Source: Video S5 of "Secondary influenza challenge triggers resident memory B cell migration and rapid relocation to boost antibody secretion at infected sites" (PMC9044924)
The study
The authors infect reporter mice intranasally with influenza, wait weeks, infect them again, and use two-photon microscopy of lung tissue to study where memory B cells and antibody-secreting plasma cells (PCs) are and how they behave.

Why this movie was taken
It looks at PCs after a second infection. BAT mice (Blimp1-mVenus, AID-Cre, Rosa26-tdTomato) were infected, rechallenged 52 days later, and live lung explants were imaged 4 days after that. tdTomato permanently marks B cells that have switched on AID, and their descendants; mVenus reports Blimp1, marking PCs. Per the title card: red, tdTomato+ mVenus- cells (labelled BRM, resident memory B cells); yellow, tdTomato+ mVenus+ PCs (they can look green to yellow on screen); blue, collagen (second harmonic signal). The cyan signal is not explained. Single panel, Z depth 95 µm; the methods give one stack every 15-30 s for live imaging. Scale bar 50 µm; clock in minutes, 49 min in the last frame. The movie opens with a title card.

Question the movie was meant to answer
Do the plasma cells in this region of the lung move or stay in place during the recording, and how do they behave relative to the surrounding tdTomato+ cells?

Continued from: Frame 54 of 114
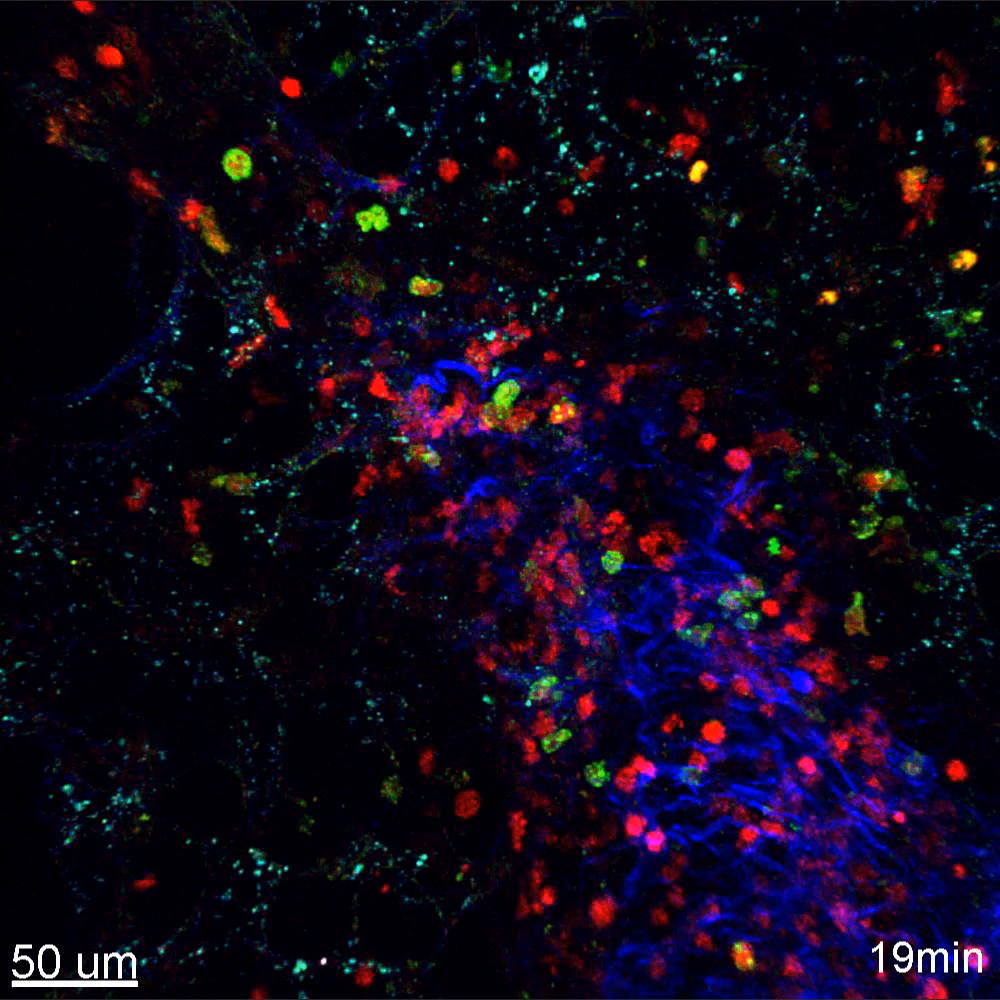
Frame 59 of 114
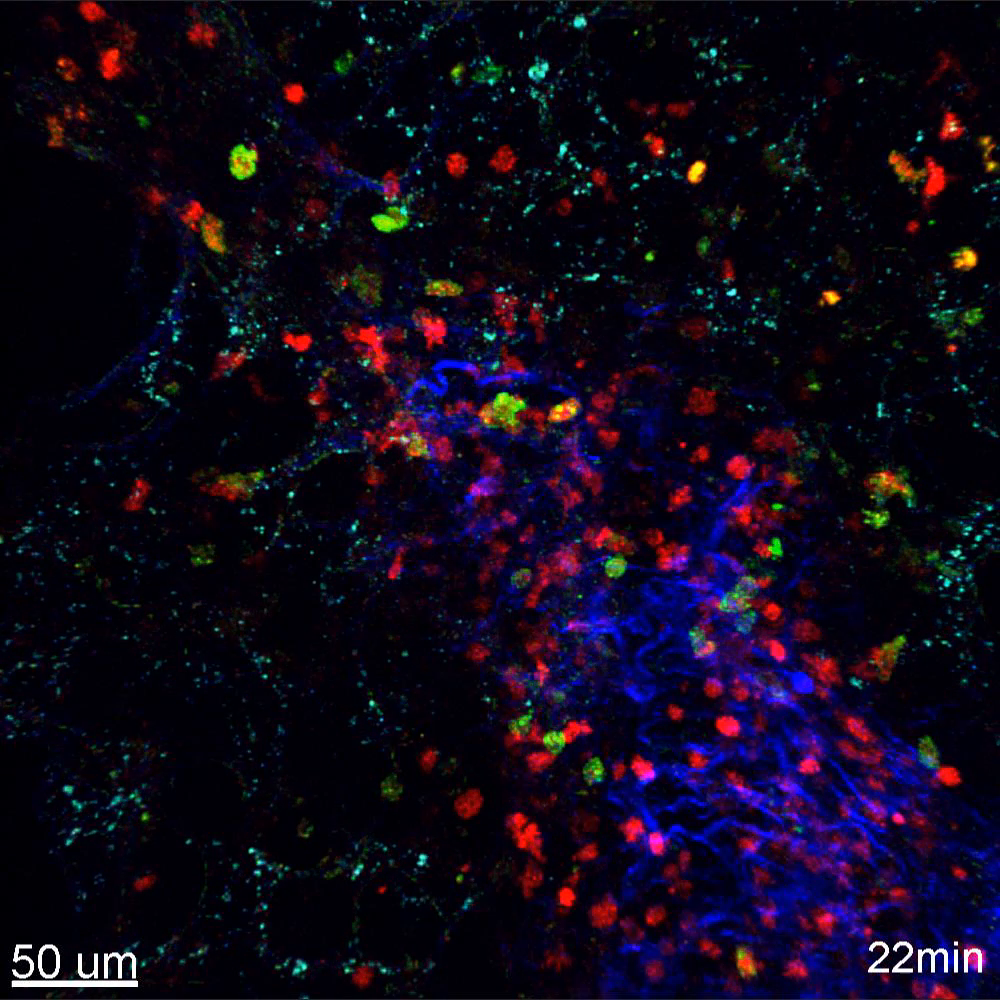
Plasma cells keep taking turns to crawl. Above the spindle, the deeply lobed cell now loses its lobes, elongates and glides about 7 µm at roughly 3 µm/min, probably as competing protrusions give way to one dominant front. Its rounded neighbour barely shifts.

At the edge of the crowd, one of the separated plasma cells travels about 17 µm, closing from roughly 21 to 14 µm on a partner that stays put; both parting and reapproach fit independent paths. Beside the tract, the tapered cell probably makes another run of about 20 µm by 20 min, then mostly reshapes in place, although a depth change could exaggerate this jump.

In the sparse tissue, a tdTomato+ mVenus- cell moves about 15 µm to lie against a nearly stationary plasma cell, so here the memory-lineage cell makes the approach; signalling remains unproven. The small, bright double-positive cells have still not moved after 22 min, which favours durable retention over a brief pause.

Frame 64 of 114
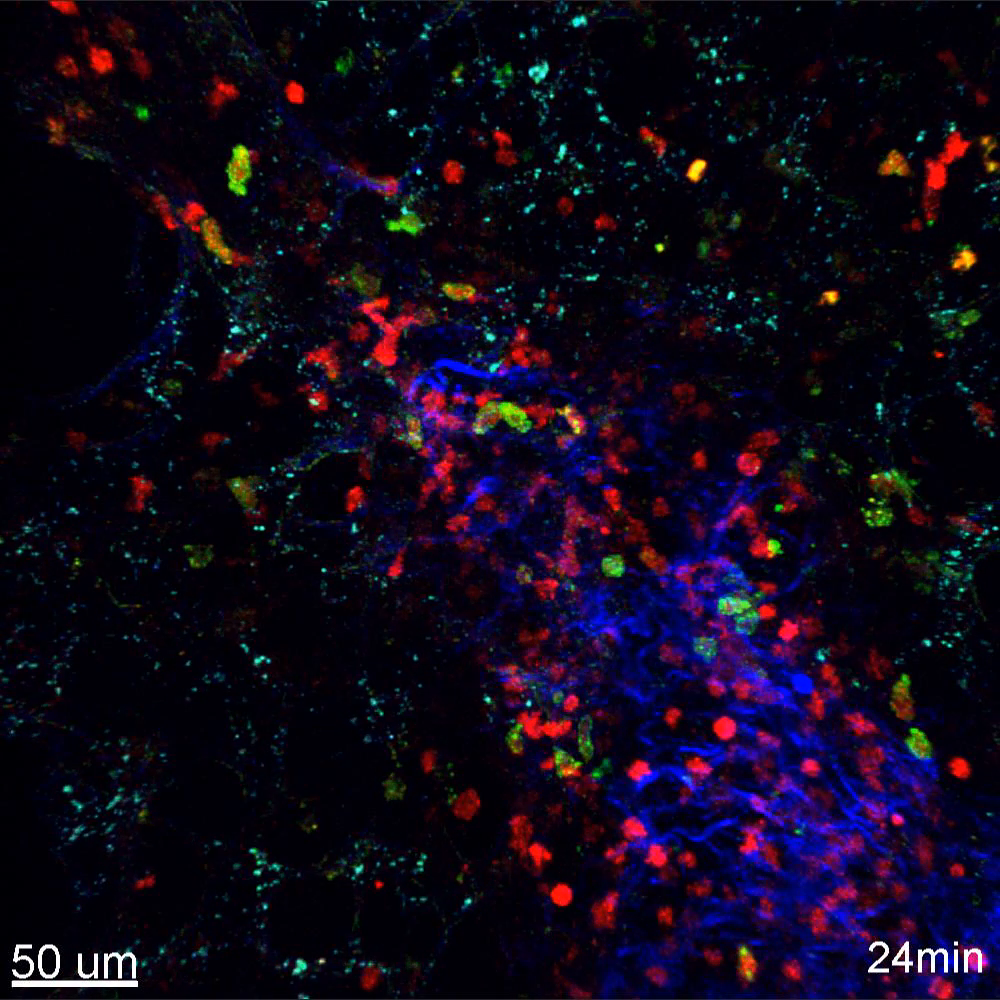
Plasma cells keep moving while staying slower and patchier than the most active tdTomato+ mVenus- cells. Beside the tract, one plasma cell travels about 16-18 µm in 2 min, drawing in a tapered shape as it goes. It closes from roughly 40 to 20 µm on a second plasma cell at the tract's margin that shifts much less. This adds a run to the intermittent pattern, and no contact is made.

Above the spindle, roles switch again: the rounded cell stretches to nearly twice its width with only about 4 µm of shift, probably as it repolarises, while its neighbour moves about 6 µm. At the edge of the crowd, the lowest plasma cell, which had barely travelled for several minutes, runs about 15 µm. It trails a thin tail from 23 min, a front pulling ahead of a slow rear, and ends about 14 µm from the middle cell, which shifts about 10 µm. A small mVenus+ body at its former place stays behind.

Several tdTomato+ mVenus- cells nearby crowd into a branched group, too close to track individually. The small, bright double-positive cells remain fixed, further supporting two behaviours among plasma cells: retained and intermittently crawling.

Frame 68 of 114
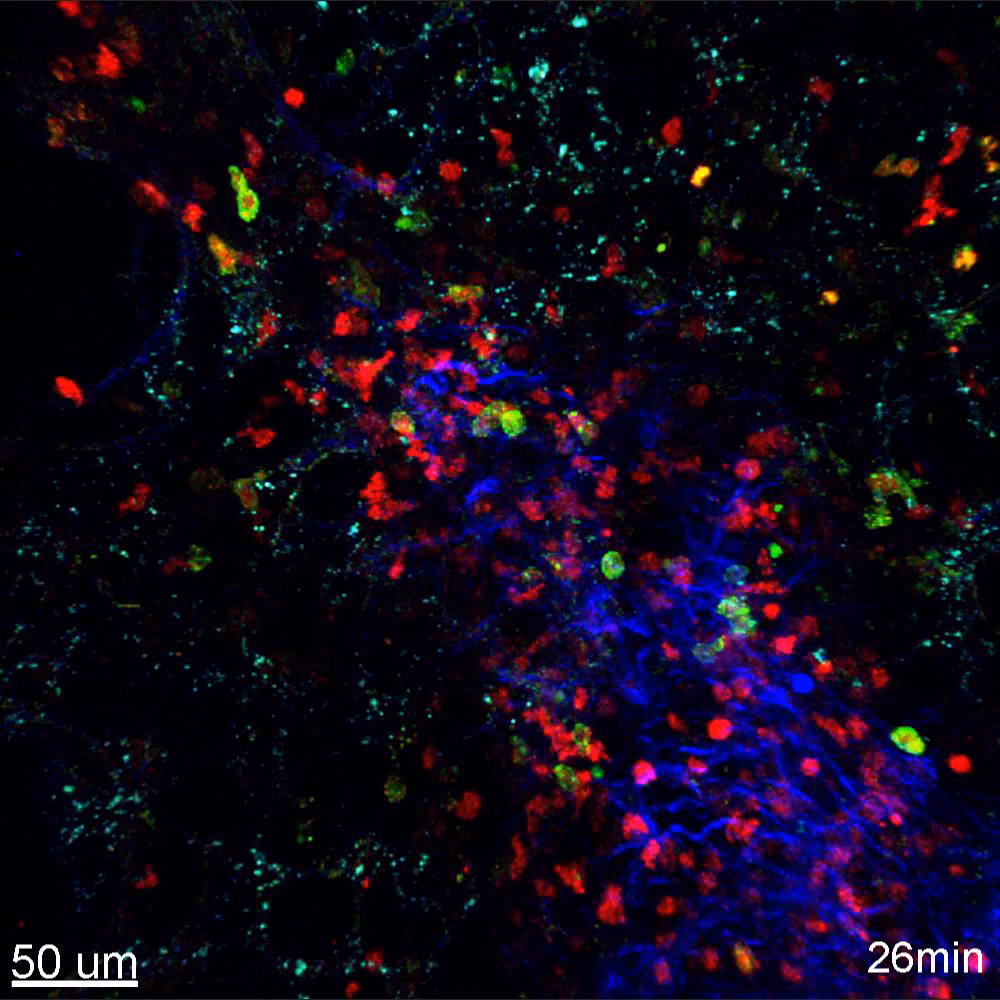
Plasma cells that had been stalling now crawl again, including one that had looked anchored. Above the spindle-shaped cell, a plasma cell stretches to about 24 µm and moves about 10 µm in 2 min, trailing a narrow tail, probably as a front pulls ahead of a slowly retracting rear. The spindle beside the thin, collagen-lined space shifts about 6 µm the same way and shortens into a wedge as its trailing end draws in. It is therefore not permanently anchored, as earlier notes suspected.

At the tract margin, the approaching plasma cell vanishes from its place within half a minute, while a dim double-positive cell shows for a single frame on the tract side of its neighbour. It may have dived past beneath the neighbour and out of the imaged depth, but the step of about 30 µm is too abrupt to be sure it is the same cell. No lasting contact is seen.

A tdTomato+ mVenus- cell brightens and probably covers 20-25 µm along the collagen-lined edge of a large dark space, again outpacing the plasma cells. The small, bright double-positive cells do not travel, so they remain the best candidates for retention.

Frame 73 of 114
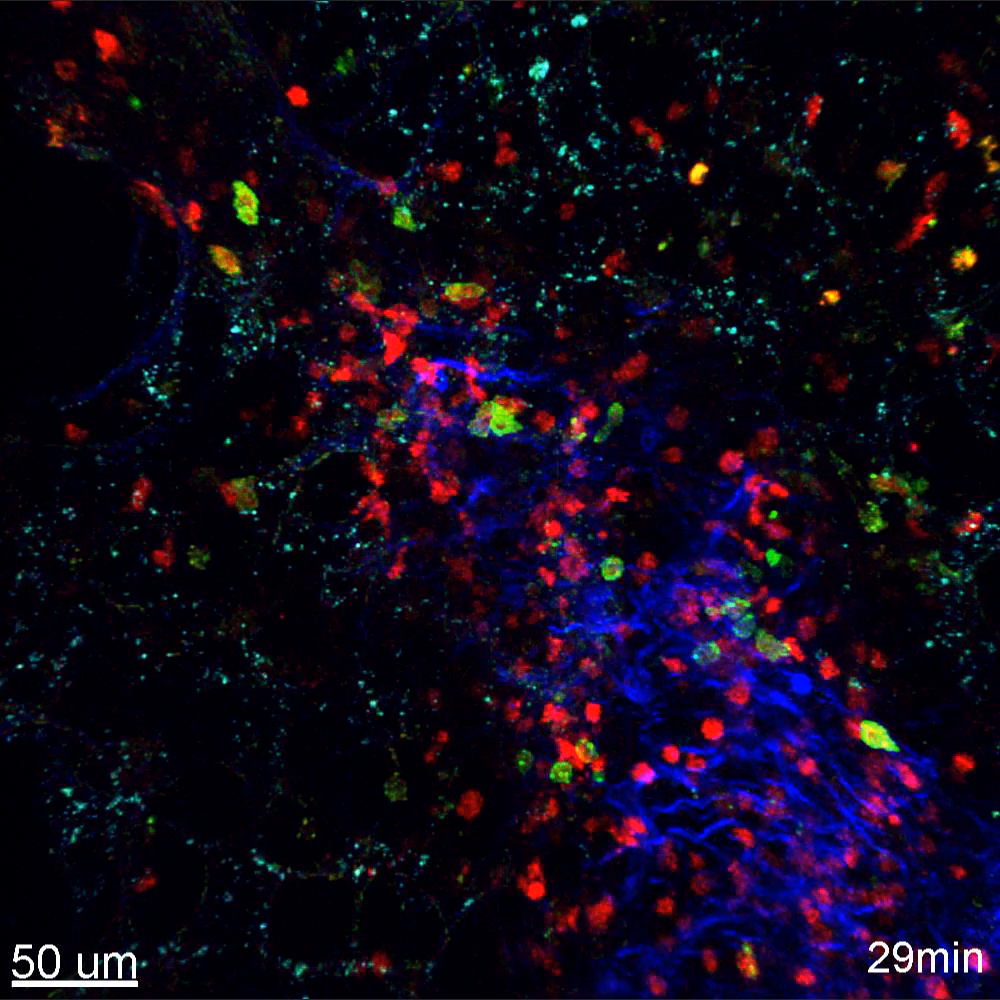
Collagen-rich tissue does not immobilise plasma cells: within the tract, one leaves a packed mVenus+ group and travels about 15 µm in 2.5 min, near 6 µm/min, while at least two of its neighbours stay behind. The rounded plasma cell left at the tract margin also restarts, tapering as it moves 12-13 µm inward. A third, deeper in the crowd, stretches into a rod and pulls about 10 µm away from the cells it was touching. Each probably builds one dominant front, perhaps using collagen-lined paths as guidance, though no alignment with single fibres is clear.

Other plasma cells nearby do not travel: one rounded cell in the tract holds its place, so the same tissue permits both behaviours. The cell above the former spindle draws in its tail and becomes compact with little net shift, ending its run. The small, bright double-positive cells remain fixed.

The tdTomato+ mVenus- cell at the dark space's edge pauses about 2 min, then probably moves another 18 µm and dims, perhaps leaving the imaged depth.

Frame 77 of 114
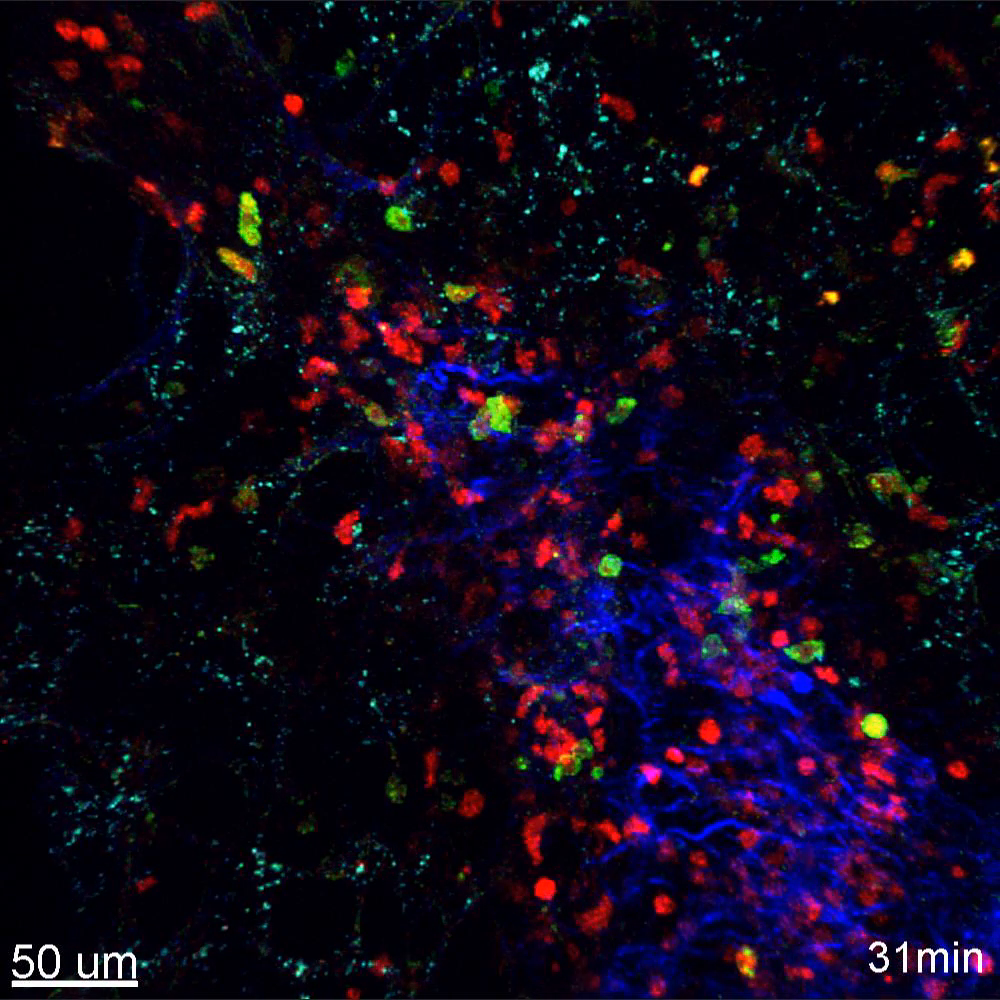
A plasma cell inside the collagen tract keeps crawling, while another at the tract margin stops, so runs end individually rather than across the region. The cell that left the packed group moves another 12-14 µm toward the tract's outer side over about 2 min and becomes tapered, while most of the group stays behind. Sustaining 6-7 µm/min across both intervals suggests a stable front-rear axis. The margin cell shifts only about 5 µm and changes from tapered to round within a minute, probably as it loses that polarity.

At the edge of the large dark space, two plasma cells lengthen and shift about 5-7 µm, whereas the brightest mVenus+ cells in the crowd only reshape.

Low in the crowd, two plasma cells about 13 µm apart meet: the lower one elongates toward the other at about 30 min, and by 31 min they touch. tdTomato+ mVenus- cells gather into a loose ring beside them, some perhaps entering the imaged depth. The meeting could be adhesion or chance in a crowded place; nothing here reports signalling. The small, bright double-positive cells remain fixed after 31 min.

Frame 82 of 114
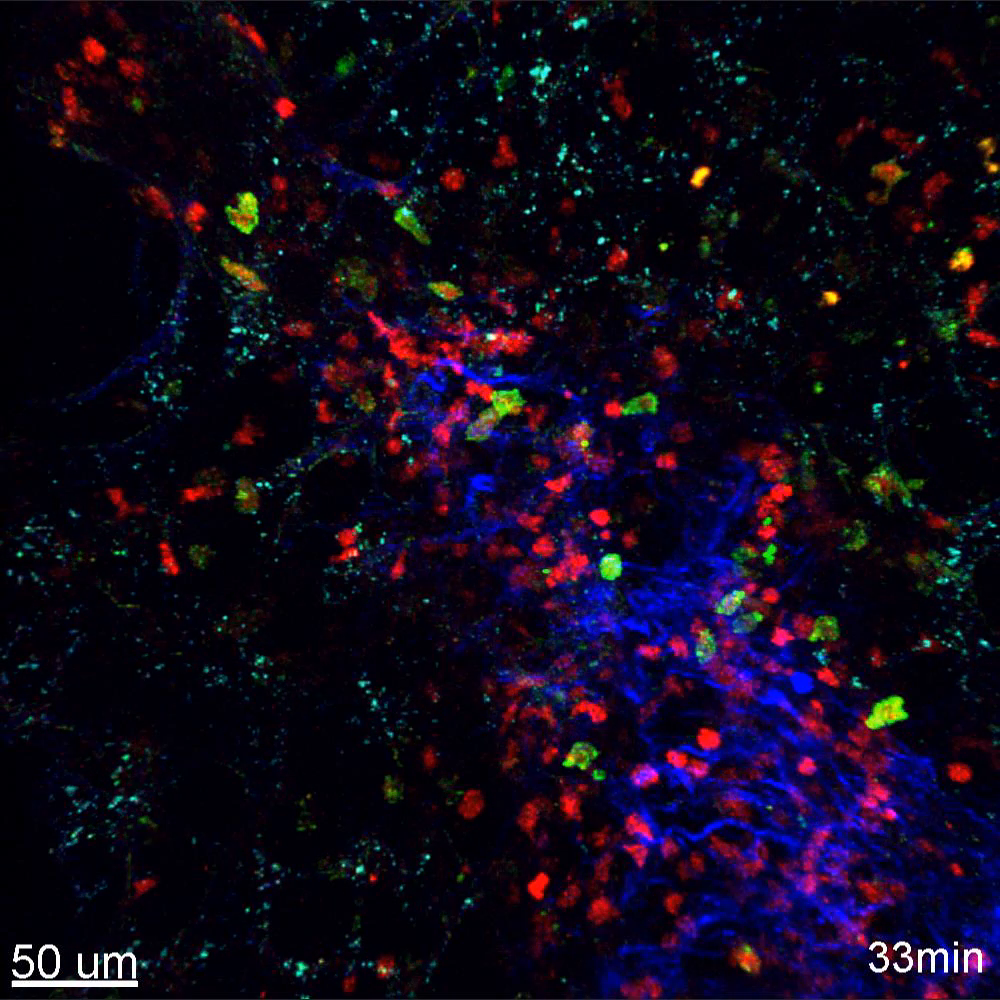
Plasma-cell polarity keeps switching on and off. At the tract's outer margin, the bright plasma cell that had just rounded up stays round for roughly the first half-minute, then becomes lobed, stretches and shifts about 7 µm, as if a new front has formed. Nearby, the cell that left the packed group adds about 11 µm at roughly 5 µm/min, now more compact than tapered, so a strongly drawn-out shape is not needed to keep travelling.

Another plasma cell, at the crowd's edge, elongates and shifts about 7 µm. Above the former spindle the reverse happens: the long plasma cell shortens from about 23 to 17 µm, throws out a side lobe and backs up about 3 µm, probably as competing fronts replace one dominant front. The former spindle itself creeps slowly on.

The loose ring of tdTomato+ mVenus- cells breaks up, while the two plasma cells beside it pull closer until they overlap as one lobed body. Their contact has thus outlasted the ring. Other tdTomato+ mVenus- cells gather into a strand beside a thin collagen bundle, perhaps sharing a path. The small, bright double-positive cells and one round tract plasma cell remain fixed.

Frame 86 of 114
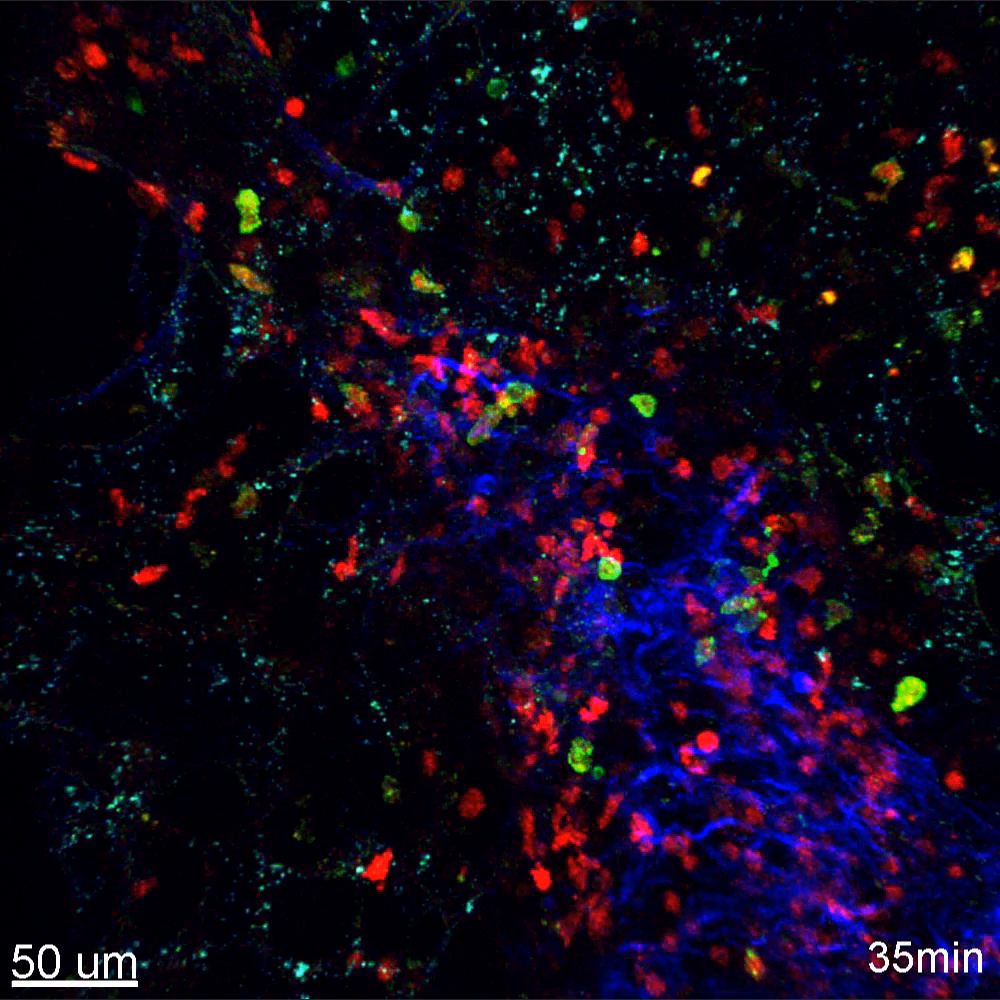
Plasma-cell runs persist or end cell by cell. At the tract's outer margin, the bright plasma cell that had re-formed a front now travels about 12 µm in 2 min, away from the collagen and into sparser tissue. It passes from lobed to elongated, then becomes a smoother oval as it slows, probably as protrusive activity subsides. Nearby, the cell that left the packed group adds about 8 µm at some 4 µm/min, slower than before. It also dims, perhaps by moving out of the imaged depth.

In the tract's interior, a bright round plasma cell holds its place while tdTomato+ mVenus- cells gather against it, so again the memory-lineage cells make the approach. Another plasma cell loses a tdTomato+ neighbour and draws in its long axis without travelling. Neither encounter shows signalling.

The tdTomato+ strand beside the thin collagen bundle breaks up, making it another passing arrangement. The small, bright double-positive cells remain fixed after 35 min.

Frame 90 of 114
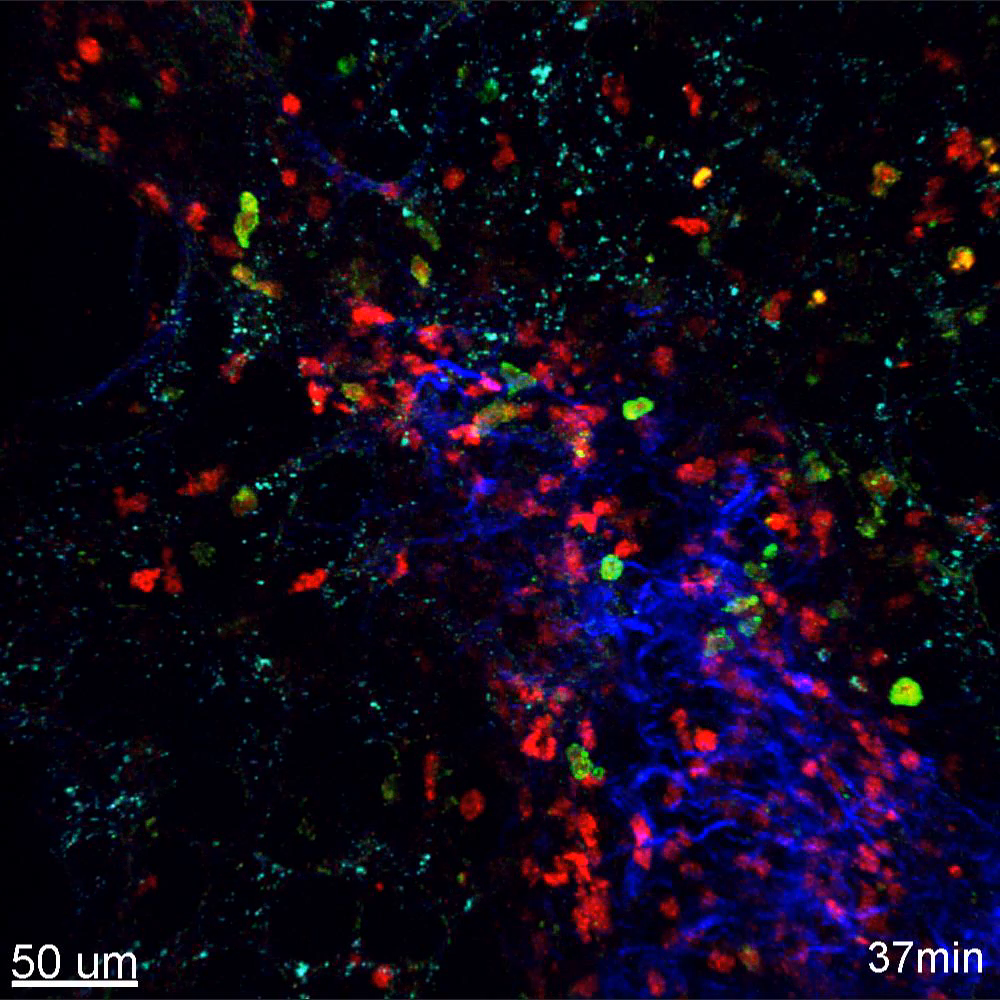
A plasma-cell run ends while others start or merely reshape, so crawling stays intermittent. At the tract's outer margin, the bright cell that had travelled into sparser tissue now draws in its long axis and becomes almost round by about 37 min, with only 2 µm of net shift, probably as its front-rear polarity is lost. The dim cell that had left the packed group also stops advancing and fades further, favouring exit from the imaged depth.

Beside the thin collagen bundle, another plasma cell holds still for about a minute, then elongates and probably shifts 8-9 µm. Two at the large dark space's edge mainly lengthen.

The round tract plasma cell stays put as most of the tdTomato+ mVenus- cells gathered against it disperse, making this contact temporary too. Elsewhere, two tdTomato+ mVenus- cells cover about 15-20 µm, again outpacing the plasma cells. Of the small, bright double-positive cells, one drifts about 4 µm, but the others remain fixed.

